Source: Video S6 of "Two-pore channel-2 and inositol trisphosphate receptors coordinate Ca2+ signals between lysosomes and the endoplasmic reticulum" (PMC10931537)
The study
The authors ask whether and how calcium release from two stores, lysosomes and the endoplasmic reticulum (ER), is related. They use cell-permeable agonists of the lysosomal channel TPC2 (TPC2-A1-N, which mimics NAADP and favours a calcium-permeable state; TPC2-A1-P, which mimics PI(3,5)P2 and favours a sodium-selective state) and caged IP3, which acts on ER IP3 receptors when released by light.

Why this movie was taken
It belongs to a series comparing IP3 uncaging alone or with TPC2 agonists. Here HEK-293 cells should be receiving uncaged IP3 plus both agonists (30 µM each). Green is the calcium dye Cal520 (brighter when cytosolic calcium rises). Cells also contain the slow calcium buffer EGTA. Single-panel TIRF imaging, showing about 140 nm next to the coverslip, recorded at about 50 frames per second. Uncaging is a 1 s, 405 nm flash; its exact time is not stated. Printed clock 0 to 67 s; scale bar 10 µm.

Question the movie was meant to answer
Does cytosolic calcium change under this combined stimulation, and if so where, when and over what area?

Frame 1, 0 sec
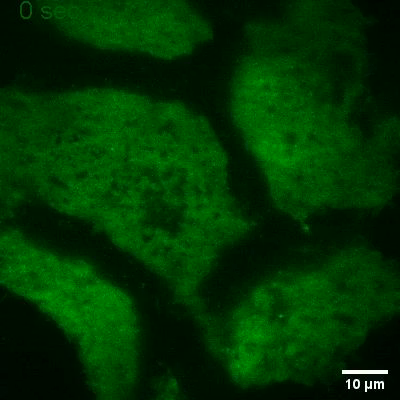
These HEK-293 cells hold cytosolic calcium very low, typically near 100 nM, by pumping it into the ER and out across the plasma membrane, while lysosomes hold a smaller store. IP3 opens receptors on the ER, and because calcium itself promotes their opening, release at one cluster (a puff) can recruit neighbours into a cell-wide wave. TPC2 lets cations out of lysosomes: TPC2-A1-N favours calcium flow, TPC2-A1-P sodium flow. The experiment asks whether opening TPC2 while IP3 is uncaged changes ER release, perhaps because lysosomal calcium primes nearby IP3 receptors. EGTA is slow enough to spare calcium at a channel mouth but captures it between clusters, so it should favour separate puffs over waves.

The cells appear to be at rest, since Cal520 is dim and fairly even across each footprint, with no wavefront or broad flare. Differences between cells probably reflect dye loading and closeness of the membrane to the glass, as TIRF sees only that thin layer. The small dark gaps are probably organelles excluding dye or places where the membrane lifts away. One cell holds a pinpoint bright spot, which could be trapped dye or a local calcium release; a single frame cannot separate these.

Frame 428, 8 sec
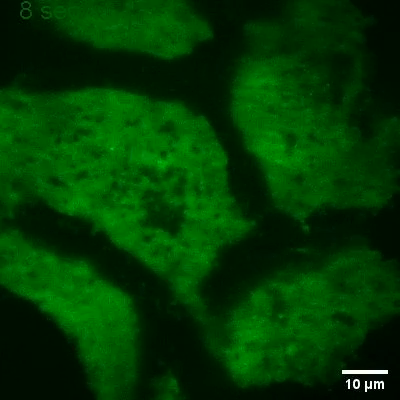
The cells have begun to release calcium in brief local puffs, and the central cell's resting level is climbing underneath them. Apart from one faint flicker at the lower cell's margin near 1 second, the first 2 seconds are quiet. Then Cal520 flares about 3 µm wide appear, roughly 40 by 8 seconds. Most are in the central cell, but the lower-left, right, upper, lower and small lower-edge cells also fire. Most are gone within about 0.1 second and none spreads, as expected when IP3 receptors in one cluster open together and EGTA catches the calcium before the next cluster responds. One site above the central dark region fires near 2.7, 4.2, 5.8 and 6.9 seconds, so it is a fixed cluster that recovers in one to two seconds. The abrupt start suggests that IP3 was uncaged at about 2 seconds, though the flash itself is not marked.

The central cell's Cal520 rises about 24% by 8 seconds, starting with the puffs, while its large neighbours gain only 3–6%. That timing favours ER release, with calcium left over from puffs or leaking from scattered receptors. Lysosomal TPC2 or entry across the plasma membrane could add to it, since the dye cannot identify the source. The fixed pinpoints in the lower and central cells persist between puffs, so they are more likely trapped dye.

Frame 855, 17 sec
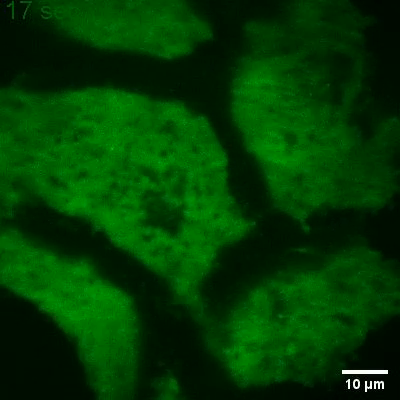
The cells keep releasing calcium in separate puffs that do not grow into a wave, as expected of IP3 receptor clusters kept apart by EGTA. About 50 Cal520 flares appear in these 8 seconds. The central cell gives most of them, from a small set of sites: one beside its dark region fires near 9, 10 and 12 seconds, another about 6 µm away near 11 and 13 seconds, and a third toward the upper margin repeatedly between 10 and 16 seconds. Such repeats mark fixed clusters that recover and fire again; in other work on HEK-293 cells, puff sites stay in place for many minutes (PMC5702060).

The neighbours are active too. The lower-left cell fires near 14 seconds and again near 16, when its flare is the widest of the interval and lasts about 0.7 second, perhaps because neighbouring clusters open together; it still stays local. The upper cell fires near 14 seconds and the right cell fires twice at the margin facing the central cell, near 15 seconds.

The central cell's overall level flattens after about 12 seconds although puffs continue, so clearance now roughly balances release. By 17 seconds all the cells are briefly quiet. IP3 may be falling or the receptors recovering. Lysosomal TPC2 could be priming or supplying these sites, but Cal520 cannot identify the store.

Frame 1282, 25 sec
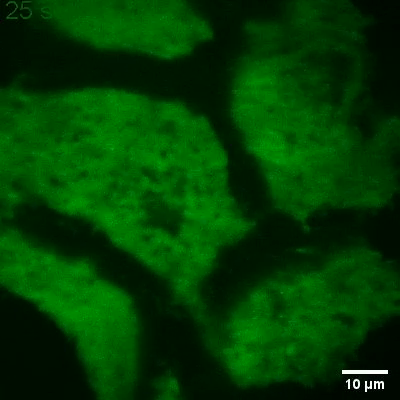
Puffs are becoming less frequent, and the upper cell is starting a slow rise of a different kind. After a lull of about 2 seconds, the central cell resumes firing near 19 seconds: Cal520 flares between its dark region and upper margin, and a site beside the dark region fires at least four times between 19 and 23 seconds, once for about half a second. I count about 20 flares in all, against about 50 in the previous 8 seconds. Outside the central cell, the right cell gives one strong flare near 21.5 seconds and the lower-left cell a weaker one near 21. Nothing spreads from any of them. Falling IP3, receptor recovery, or local emptying of the ER near active clusters could each explain the decline.

Background calcium in the central cell stays level. The upper cell, which has hardly puffed, brightens evenly by nearly 10% from about 22 seconds, without a flare, so its gain does not come from visible puffs. TPC2 leak, diffuse ER release or entry across the plasma membrane could supply it.

The fixed pinpoint in the central cell persists between puffs while fading a little against its surroundings, which fits slowly bleaching trapped dye. Whether TPC2 primed the active sites remains unknown.

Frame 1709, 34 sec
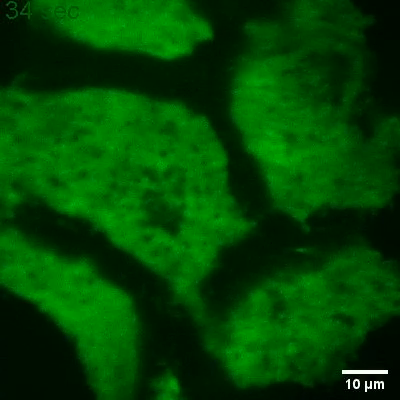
Calcium is now rising diffusely in all the cells as puffs fade. The upper cell and the small cell at the lower edge of the field lead, each gaining about 40% in Cal520 over the interval; the right and lower cells gain about 15–20%, and the lower-left and central cells about 10%. No regenerative wave crosses any cell, but the central footprint is uneven: the end farthest from the right neighbour gains nearly 20%, while the puff-dense middle gains only about 6%. Local ER emptied by earlier puffs could hold the middle back, but that is a guess.

Puffs are sparse and weaker rather than absent. The central cell gives a few between 27 and 30 seconds and then falls quiet; the lower cell fires twice near 26 seconds and the lower-left cell near 28 and 31. The cells that lead the rise show no clear puff here, so visible puffs are not its main source.

TPC2 opening could supply the rise, either directly or by mobilizing the ER. In HEK-293 cells TPC2-A1-N alone releases ER calcium in a way that needs lysosomal calcium (PMC13462750). In other cell types it also raises calcium without any TPCs (PMC12446622), so an off-target effect is possible. Residual IP3 could contribute. A shared change in focus or illumination cannot explain such different rates.

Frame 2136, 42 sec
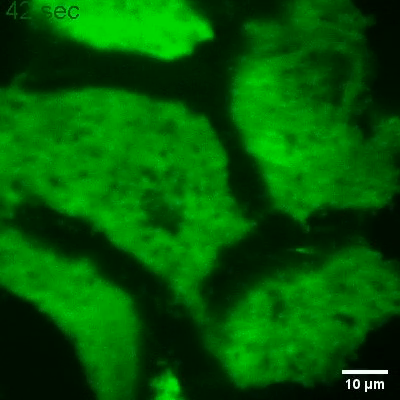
The cells are now raising calcium mainly in a diffuse way, and the upper cell and the small lower-edge cell are pulling far ahead. Over the interval Cal520 gains about 50% in the upper cell, whose whole visible footprint lifts nearly together, and about 70% in the small one. The right and lower cells follow with about 30%, the central and lower-left cells with just under 20%. The two leaders are not neighbours, so each cell probably sets its own pace.

These unequal, accelerating rises argue against a shared focus or illumination change as their cause, though slight hesitations common to the cells suggest that one adds small ripples. In the leading cells, calcium may be reinforcing its own release through IP3 receptors as EGTA becomes loaded. In other work on HEK-293 cells, global IP3 signals grow by diffuse ER release while puffs fade, but those peaked within about 5 seconds (PMC7253181); this far slower climb may need a sustained source such as agonist-held TPC2.

Puffs have not stopped. The lower-left cell fires near 39, 40 and 41 seconds at almost one site, and the lower cell near 37 and 39. Some IP3 receptor clusters therefore remain able to fire on the rising background. The central cell, once the most active, gives only faint flickers and lags, so early puffing does not predict which cell rises first.

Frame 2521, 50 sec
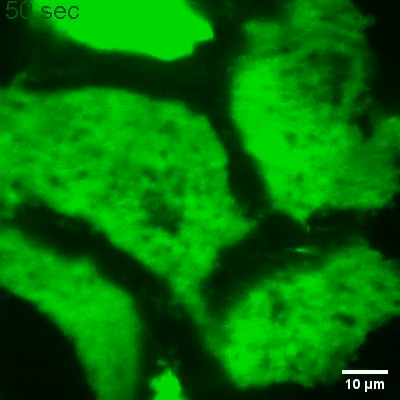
All the cells are now raising cytosolic calcium strongly, with the right, lower and central cells catching up. Cal520 gains about 35–40% in the right and lower cells over these 8 seconds, and 20–30% in the central and lower-left cells. It quickens in the same second, near 46–47, in several cells, so a small common focus or illumination step probably contributes there. The upper and small cells have reached the display ceiling, which hides any further rise or plateau. No front crosses any cell. The right cell's inner margin and the near end of the lower cell look brightest, but both already were, which probably reflects more dye or closer contact with the glass.

A few puffs still ride on the rise: the lower-left cell fires near 43, 44.5 and 46 seconds at the site active just before, about every 1.5 seconds, and the lower cell weakly near 46. IP3 receptor clusters are thus neither emptied nor fully inhibited there.

Most cells are separated by gaps, though the central cell's tail reaches the lower cell. A shared stimulus is therefore more likely than calcium passing between cells. Sustained TPC2 opening or diffuse ER release through IP3 receptors could outpace the pumps while EGTA fills. Store-operated entry is less favoured, because TPC2-A1-N suppresses it in HEK-293 cells and TPC2-A1-P strengthens that effect (PMC13462750).

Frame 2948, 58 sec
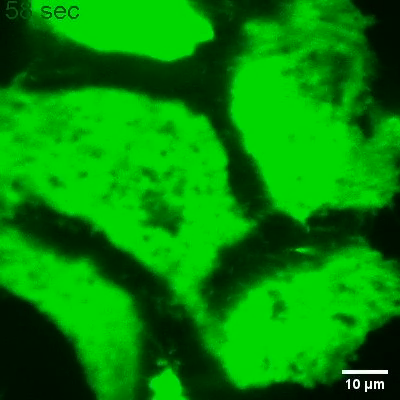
The cells are still gaining calcium faster than they can clear it, more than 30 seconds after the diffuse rise began, and none shows recovery where the display can still report it. Cal520 climbs throughout the interval in the central, right and lower cells, and more modestly in the lower-left neighbour. The fully bright area seems to spread across the right and lower cells, but it grows outward from regions that were already brightest, as each reaches the display ceiling, so this is not evidence of a travelling wave. Any puffs within those regions would now be hidden.

The small dark gaps keep their places, which fits organelles or lifted membrane and argues against large membrane movement.

Calcium released in one brief pulse would normally be falling by now, so either a source remains open or removal has slowed. Agonist-held TPC2 with the ER release it may trigger, lingering IP3 acting on the ER, or entry across the plasma membrane could supply it, with EGTA probably increasingly loaded. Cal520 cannot separate these.

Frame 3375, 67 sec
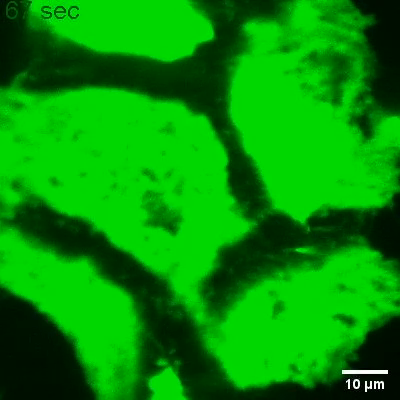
The cells end the recording with cytosolic calcium still rising, but more slowly. Wherever Cal520 remains below the display ceiling it keeps climbing, with no sign of recovery, yet the dimmer parts of the right and central cells gain only about half as fast at the end as near 55 seconds, and those of the lower cell far less than half; the lower-left cell slows least. Release and removal may be nearing balance, or the dye may be approaching saturation. Many of the central cell's small dark gaps fade in place while its larger dark region persists, so brighter dye is probably masking them rather than organelles moving away. Most of each footprint is now at the display ceiling, which hides peak height, any plateau and any remaining puffs.

Over the whole movie, calcium first rose in brief local puffs, most in the central cell but present in every cell, and then as a slow, wave-free rise everywhere, led by cells that had puffed little. The puffs fit IP3-receptor clusters; the later rise could combine TPC2 leak, ER release, plasma-membrane entry and slowed pumping. Separating these needs the IP3-only and agonist-only comparisons, or emptied stores.

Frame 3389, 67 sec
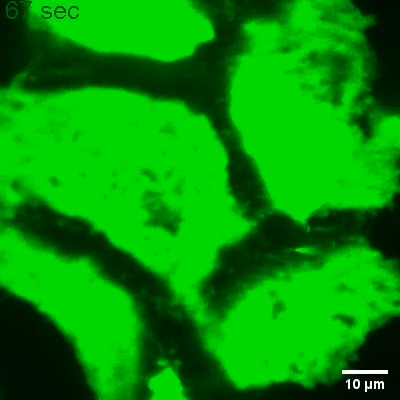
The cells do not visibly change over this last fraction of a second: cytosolic calcium stays high, and the small differences in Cal520 along the cell margins are no larger than frame-to-frame flicker. That is expected if the late rise is slow, because a drift built up over tens of seconds moves too little in so short a time to see.

An IP3-receptor puff, by contrast, typically rises within tens of milliseconds, so one could have shown here. None appears in the dimmer outer part of the right cell or in the central cell's dark region, but the rest of each footprint is at the display ceiling and could hide one. Whether calcium would later fall, and which store or entry route sustains it, remains open.

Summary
HEK-293 cells keep cytosolic calcium low with pumps. IP3 receptors release ER calcium, and calcium helps neighbouring receptors open; TPC2 passes cations out of lysosomes. EGTA tends to keep ER release local by catching calcium between receptor clusters.

The cells were quiet until about 2 s, when local Cal520 puffs about 3 µm wide began, probably just after uncaging. Roughly 40 appeared by 8 s and 50 more by 17 s, most in the central cell but some in every cell, many from fixed sites that fired again. None spread into a wave. The central cell's baseline rose about 30% by 12 s and then levelled. Puffs thinned to about 20 between 17 and 25 s and became sparse later, continuing at one lower-left site until about 46 s. A diffuse rise began near 22–25 s in the upper cell and a small cell at the lower edge of the field, and in the others by about 30 s. Cal520 was still rising, more slowly, at 67 s wherever the display was not saturated. TPC2 leak, ER release, plasma-membrane entry or slowed pumping could sustain this rise.

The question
Largely answered for what changes, not for why. Cytosolic calcium changes in two forms: puffs from about 2 s, densest up to 16 s and in the central cell, then a rise across every visible footprint from about 22–30 s. The 0, 17, 42, 58 and 67 s frames show the widespread rise; most puffs last about 0.1 s and lie between them.

Peak and plateau are hidden by saturation, and TIRF reports only the layer beside the glass. The flash is not marked and the time of agonist addition is not stated, so delays are estimates. None of the paper's five companion recordings, whose treatments I cannot assign, shows a comparable rise, and each has fewer detectable puffs in its first 31 s (6–32 against 84 by one count). But four end near 31 s, the fifth dims and blurs late, and cells and display differ. The movie alone cannot identify the store or show that the agonists enhance IP3 release. In HEK-293 cells TPC2-A1-N alone empties the ER and suppresses store-operated entry (PMC13462750), but it also raises calcium in other cell types lacking TPCs (PMC12446622). Matched single-treatment recordings are needed.

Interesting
1. The upper cell and the small lower-edge cell, which are not adjacent, rise first although they puffed least, while the central cell puffed most and lags. Within the central cell, the puff-dense middle also rises later than its far end. Puffing may drain local ER, or the rise may come from another source. Confidence is moderate, because dye loading and visible area differ. Test with a ratiometric dye and measurements of ER and lysosomal calcium in the same cells.

2. The diffuse rise grows as puffs decline, yet one lower-left site fires about every 1.5 s on top of it. Release may shift from clustered to dispersed IP3 receptors without disabling clusters, or another source may take over. Confidence is low. Test by blocking IP3 receptors, removing external calcium or knocking out TPC2, with unsaturated recording.

3. A thin streak beside the lower cell, barely detectable at first, appears by about 3 s, as puffs begin and before that cell's dye has brightened much, and strengthens later. Membrane may be making new contact with the glass, perhaps in response to calcium. Confidence is low. The streaks in the right cell's outer part are weaker evidence, because brighter dye could simply reveal them. Test with membrane and actin markers, with and without BAPTA.

